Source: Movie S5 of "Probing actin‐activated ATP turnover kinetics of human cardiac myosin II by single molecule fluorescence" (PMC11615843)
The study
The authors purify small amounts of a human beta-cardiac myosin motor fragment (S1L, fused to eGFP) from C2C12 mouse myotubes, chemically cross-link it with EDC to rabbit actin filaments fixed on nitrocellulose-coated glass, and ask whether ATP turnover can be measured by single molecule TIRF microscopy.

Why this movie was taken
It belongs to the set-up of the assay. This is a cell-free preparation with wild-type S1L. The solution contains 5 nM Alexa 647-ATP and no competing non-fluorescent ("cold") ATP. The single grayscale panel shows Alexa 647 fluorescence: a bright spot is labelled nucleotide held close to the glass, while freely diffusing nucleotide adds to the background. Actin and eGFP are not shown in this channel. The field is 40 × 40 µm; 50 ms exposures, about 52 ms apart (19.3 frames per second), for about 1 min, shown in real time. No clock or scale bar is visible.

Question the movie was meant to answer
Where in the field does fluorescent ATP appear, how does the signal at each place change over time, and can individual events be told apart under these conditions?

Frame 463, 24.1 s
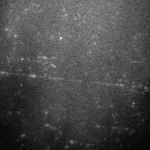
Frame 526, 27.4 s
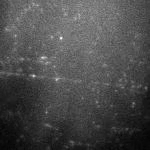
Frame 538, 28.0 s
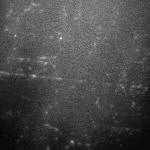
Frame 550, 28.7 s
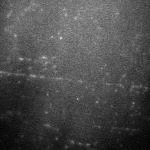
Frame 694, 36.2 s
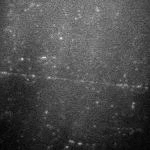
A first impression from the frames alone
A site whose loading is seen then stays labelled for about 36 s. Seen: label builds here between about 22.5 and 23.8 s, its partner bead leaves by 24.6 s, and a small spot is then visible at the same place in nearly every later sampled frame (25.7 to 60.0 s). The two spots the notes call persistent were lit from the start, so this is a rarer long hold with a visible beginning. Known: actin-activated cardiac turnover takes tenths of a second, while basal turnover takes tens of seconds. Inference: either a head is not activated by actin (damaged, or cross-linked in an unproductive geometry, or adsorbed to glass), or the nucleotide is stuck, or several heads refill the site. It also suggests that one dye might survive for tens of seconds, which would weaken bleaching as the main cause of short visits. The close-ups are sampled, so short dark gaps are not excluded.

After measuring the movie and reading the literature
One glass spot stays lit, but unevenly
One spot beside the actin filaments lights up with labelled ATP and stays lit to the end of the movie, but it first appears 9 seconds earlier than reported and its brightness is uneven, so it does not show one molecule held for 36 seconds, and similar long-lit spots are already explained in the paper as slow ATP turnover by myosin stuck to the glass.

What could not be tested comes first: no myosin-free movie with labelled ATP exists here, so the cause of this spot is inferred, and the report concerns one site.

The spot is real. Its signal rises by 33 grey levels between the first 13 s and the last 31 s; the largest rise at 200 blank places is 2.2. From 22.5 s to the end, 0 of 360 samples fall in its dark range. Every second frame was read, so single-frame gaps remain possible.

The description needs correcting. Light first appears at 13.1 s, not 22.5 s, and stays dim at the same position until 22.4 s. A quarter of those dim samples overlap darkness, so the earlier phase may not be continuous. After 22.5 s brightness is uneven: extra light for 0.3 s at 24.9 s shifts the centre by about 100 nm, and at 26.6 s the spot falls for half a second to its earlier dim level. None of 34 other places lit then falls by more than 40%, so that dip is local.

My first count of levels does not survive testing. The fit finds 12 segments, but correlated noise around one constant level gives a median of 7 and up to 18, and slow drift reproduces a similar dip in 21 of 200 runs. Focus also changes near 29 s. One dye of varying brightness therefore remains possible, and several occupants are likely but not shown.

Long holds are not unique to this place. In S5, 18 of 880 off-filament runs with visible onset exceed 20 s, and 4 of 660 sites exceed 36 s. In S6, with unlabelled ATP, 53 off-filament sites gave 17 runs over 20 s and 3 over 36 s.

The simplest account is slow turnover by heads on the glass that actin does not activate. The authors describe adsorbed S1L in this movie, assign a 0.03 per second phase to such heads or to unproductively cross-linked ones, and plot on-filament dwells beyond 50 s. One hold at that rate outlasts 36 s about one time in three. Their bleaching rate of 0.004 per second already implies long dye survival.

Against this, eGFP here is at most faint in Figure 7a, so myosin at this place is not shown. Nucleotide stuck to BSA or a contaminant, known from the group's earlier paper PMC7806905, is the main rival. What is left as new is only this dot's time course.

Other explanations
1. Nucleotide or dye stuck to glass, BSA or a contaminant (about 30%). For: weak eGFP; the group reported BSA binding and stationary contaminants, some outside filaments; off-filament S6 place (38,29) is lit from 0 to about 157 s. Against: nothing decisive; a visible onset fits this too.

2. One dye whose brightness changes through height, focus, illumination or photophysics (about 35%, overlaps the main account and rival 1). For: centre fixed within about 0.1 px, correlated noise, simulated drift imitates many steps and sometimes the dip; locked Alexa-ATP traces are noisy from height changes; no autofocus. Against: 0 of 34 other lit places share the dip, which excludes a field-wide change but not a local one.

3. A permanently damaged head holding ATP (under 10% as a demonstrated reading): the movie ends before release, and a 50 nM cold ATP wash was meant to block such heads.

4. One fast actin-activated or 0.3 per s nonspecific dwell: excluded for 36 s at the paper's rates (2e-5 or less).

5. Drift, repeated frames or compression as the cause of the spot: not supported.

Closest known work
PMC11615843 (source; passages, main figures and supplement seen): same movie and preparation; adsorbed S1L, 0.03 per s phase, long dwells. Left over: the time course of this one dot.
PMC7806905 (nearest other paper, opened, passages read): Alexa-ATP on skeletal HMM/S1; slow basal phase (0.05-0.08 per s in the actomyosin fit), bleaching 0.004 per s, BSA and contaminant binding, events outside filaments, height noise. Differs in myosin and anchoring. Nothing mechanistic is left as new.
PMC10008826 (opened, passages read): same expression system; cites basal rate near 0.02 per s for shorter cardiac constructs.
PMC9356070 (search result only, not opened).

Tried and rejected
Counting molecules from levels: rejected, because correlated-noise simulations give as many segments as the site and single events near the site range from 10 to 50. The rise near 29 s as binding: rejected, adjoins refocusing. White noise as the cause of the steps: 0 of 200 simulations gave extra segments or a dip, but white noise is the wrong model here. "Most long holds are multi-level" (15 of 18 off-filament runs): not used, for the same over-fitting reason; only 9 of 18 have a highest level at least 1.8 times the lowest. The earlier S6 census (47 runs over 20 s) included on-filament sites and allowed gaps; replaced by the stricter count in a check. Filament masks were drawn by hand and one pair of the 18 S5 runs lies within 4 px, so counts are approximate.

